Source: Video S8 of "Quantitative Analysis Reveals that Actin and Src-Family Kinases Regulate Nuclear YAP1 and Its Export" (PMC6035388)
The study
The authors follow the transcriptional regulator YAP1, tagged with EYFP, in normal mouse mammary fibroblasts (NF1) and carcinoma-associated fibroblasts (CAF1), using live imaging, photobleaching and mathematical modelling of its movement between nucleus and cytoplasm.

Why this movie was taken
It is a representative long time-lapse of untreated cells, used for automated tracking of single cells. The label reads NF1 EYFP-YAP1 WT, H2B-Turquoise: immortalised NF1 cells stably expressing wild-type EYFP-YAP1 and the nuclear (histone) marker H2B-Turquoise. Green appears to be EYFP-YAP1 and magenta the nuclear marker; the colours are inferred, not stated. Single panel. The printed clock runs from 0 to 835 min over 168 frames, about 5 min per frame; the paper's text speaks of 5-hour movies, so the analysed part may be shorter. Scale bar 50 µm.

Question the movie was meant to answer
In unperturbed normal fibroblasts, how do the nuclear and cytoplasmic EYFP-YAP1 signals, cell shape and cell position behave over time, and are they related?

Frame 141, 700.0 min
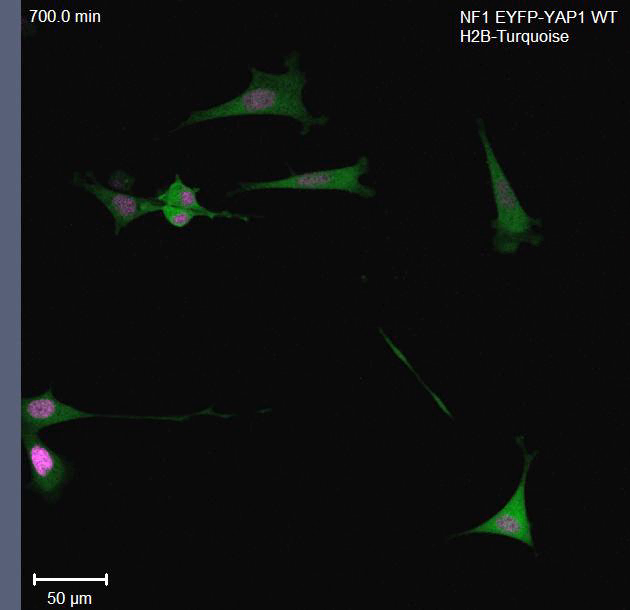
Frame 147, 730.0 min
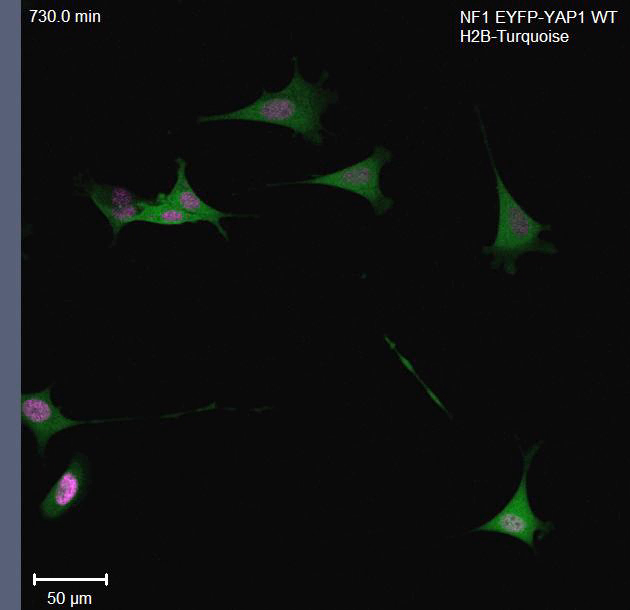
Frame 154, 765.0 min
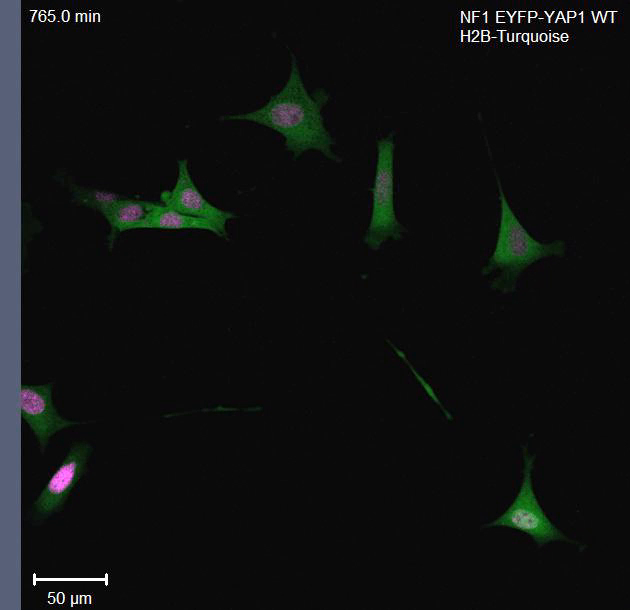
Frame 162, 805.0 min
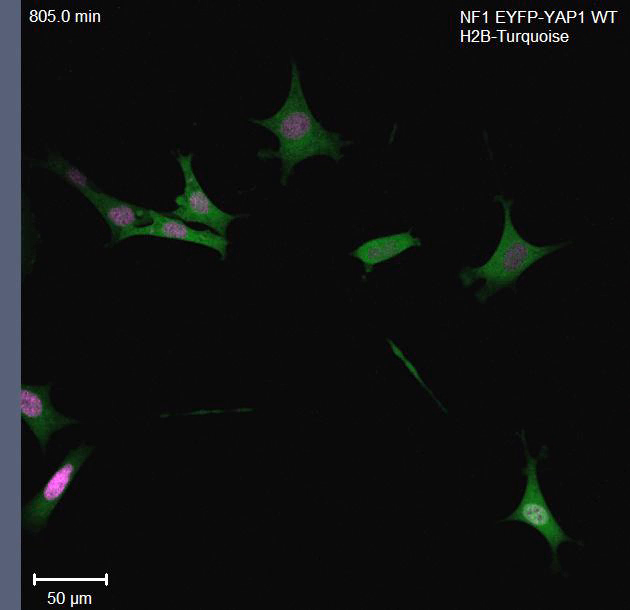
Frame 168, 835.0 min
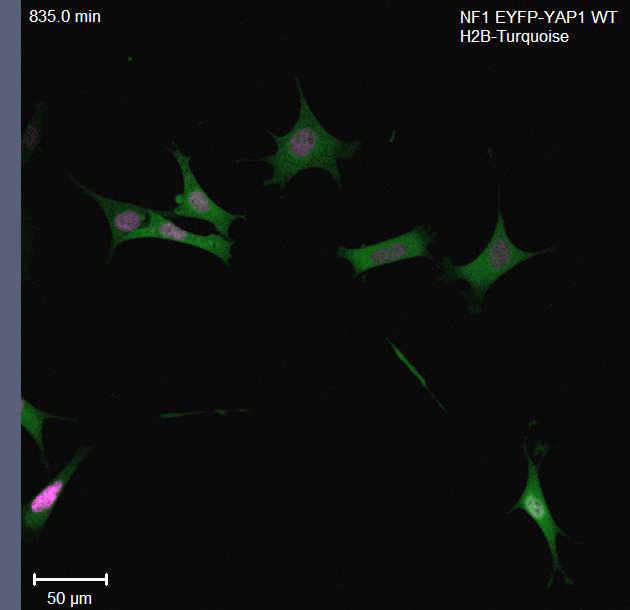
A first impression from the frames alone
One nearly stationary cell moves from cytoplasmic to strongly nuclear YAP1 without a matching shape change, overshooting its earlier balance. After a process breaks at 650-655 min, the cell's nuclear-to-perinuclear EYFP ratio falls to about 0.7 at 670 min. It then passes its previous value of about 1.1, reaches about 1.7 by 785 min and holds near 1.6 as the cell later narrows. Area, total EYFP and H2B stay nearly constant until about 765 min, so redistribution is well supported. No other cell does this. The inference is a change in import, export or nuclear binding: either an overshooting rebound from the collapse or an independent switch such as cell-cycle progression. The cell may descend from the bright right-edge cell that probably divided at about 130-250 min, but its passage along the field edge makes that lineage uncertain.

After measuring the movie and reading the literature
YAP1 swings into one fibroblast's nucleus
In 1 of 10 measurable normal fibroblasts, nuclear YAP1 first fell and then rose more than twofold over about two hours while the cell kept the same area and became more compact; whether the recoil just before it was the cause is untested.

Fibroblasts continually exchange YAP1 between nucleus and cytoplasm, and the source paper finds that on average YAP1 becomes more nuclear as a cell stretches. One bright NF1 cell in Video S8 makes an unusually large swing.

First, what went against the reading. The event is not one of a kind: among 10 evaluable NF1 cells it is the largest near-constant-area rise (x2.16), but four others reach x1.41-1.68. And the recoil before it is not shown to be the cause. A dip followed by an overshoot came after 2 of 7 scored retractions, against 8% of 258 overlapping windows without one; without the two positive cells it was 0 of 4. This same cell shrank earlier without overshooting. No CAF1 cell of 11 rose twofold, though that movie is crowded.

What is seen is solid. The nuclear-to-perinuclear ratio is 1.01 ± 0.06 until about 645 min. A lower process lets go and the cell moves about 13 µm. The ratio falls to 0.73 at 675 min, rises to 1.74 at 785 min and stays near 1.7 to the end. In the cleanest 50 minutes total EYFP changes by 1% and H2B is flat, while nuclear signal rises and cytoplasmic signal falls. A fixed disc gives the same curve. Absolute brightness drifts in other cells and this nucleus's total H2B rises about 30%, so the claim rests on ratios; three other tracked cells' ratios moved by about a fifth or less over the same period. Thickening may deepen the dip.

Area is constant, but shape is not. The cell becomes more compact as YAP1 enters, opposite to the published average, and later elongates with no change in ratio. The paper's per-cell correlations lie on both sides of zero, so this is within its spread; the cell may even be in its data set (tracking rules).

Cause and mechanism are untested. Published rates (import 0.021, export 0.046 per second) would re-equilibrate within minutes, so a rise of about 110 minutes suggests slowly changing export, import or binding. Spontaneous fluctuation is the simplest account; recoil, lost contact and cell-cycle timing remain open.

Franklin et al. (PMC7486942) already report YAP localization inverting within 120 min in epithelial cells and resets over 0.5-2 h. What is left is one large fibroblast example, with a persistent level above its earlier baseline. Cutting processes by laser in cells carrying YAP1, an inert EYFP and a cell-cycle reporter would test the trigger.

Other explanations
1. H2B spill, focus or thickness: for, nuclear H2B total +30% and brightness drift in other cells; against, H2B mean flat in frames 142-152, falling ring, stable ratios elsewhere. 0.08 for the whole rise; about 0.3 as part of the dip. 
2. Recoil-triggered overshoot: 2 of 7 retractions, not separable from background. 0.2. 
3. Relief of cell contact: for, a neighbour lies alongside until about frame 112 and a blurred bright body is at the process tip in frames 124-130; against, the rise starts about 40 min after release; body unidentified. 0.15. Untested. 
4. Cell-cycle switch: for, a bright cell at the right edge rounds and divides at about 135-230 min and nuclear H2B total rises; against, lineage leaves the field and H2B falls later. 0.15. Untested without a reporter. 
5. The published stretching link: against, in this cell perimeter falls and circularity rises during the gain (r = -0.82 and +0.87) and later elongation changes nothing; perimeter also falls in tracks 0 and 1 (x0.71, x0.69), but rises in track 10 and is flat in track 4. 0.07 here. 
6. New protrusion or migration: begins about frame 144-146, after the rise began at about 139. 0.1 as the start.

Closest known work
Nearest: PMC7486942 (Franklin et al. 2020; opened in passages). MCF10A cells show large N/C fluctuations 'with localization inverting within 120 min', and resets (exodus then re-entry, 0.5-2 h) induced by calcium, actomyosin modulation or mitosis; 23% of untreated MCF10A cells show at least one detected fluctuation in 24 h. Same: exodus and re-entry, size, timescale. Left as new: a sparse mouse fibroblast, with near-constant area and a persistent level above the earlier baseline, after a process lets go. 
PMC6035388 (source; opened): average shape coupling; opposite sign in this cell. 
PMC5289939 (search opening only): separates cell shape from YAP localization statistically. 
PMC8767199 (search opening only): mitotic reset of YAP, nuclear YAP in migrating cells. 
PMC12009147 (search opening only): YAP translocation after applied stress.

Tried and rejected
Retraction trigger: first test, 8 events, mean log2 post/pre 0.10; second test, 2 of 7 against 8% of windows; not established. Uniqueness: rejected as a statement of kind, kept only as largest of 10. Second cell (H2B-bright, lower left): 1.35 to 2.27 at frames 43-67 with nuclear H2B x1.24; before its retraction at frame 24 the ratio was 1.65 with H2B 205, and 2.37 at frame 63 with H2B 201, so constant spill does not explain the gain over its own baseline, but it is weaker evidence. Track 1's jump at frames 91-112: rounding onto another cell, excluded. Ratio near 2 at frames 88-90: cell cut by the field edge, excluded. Large CAF1 rises in a check: merged masks, gone after filtering.

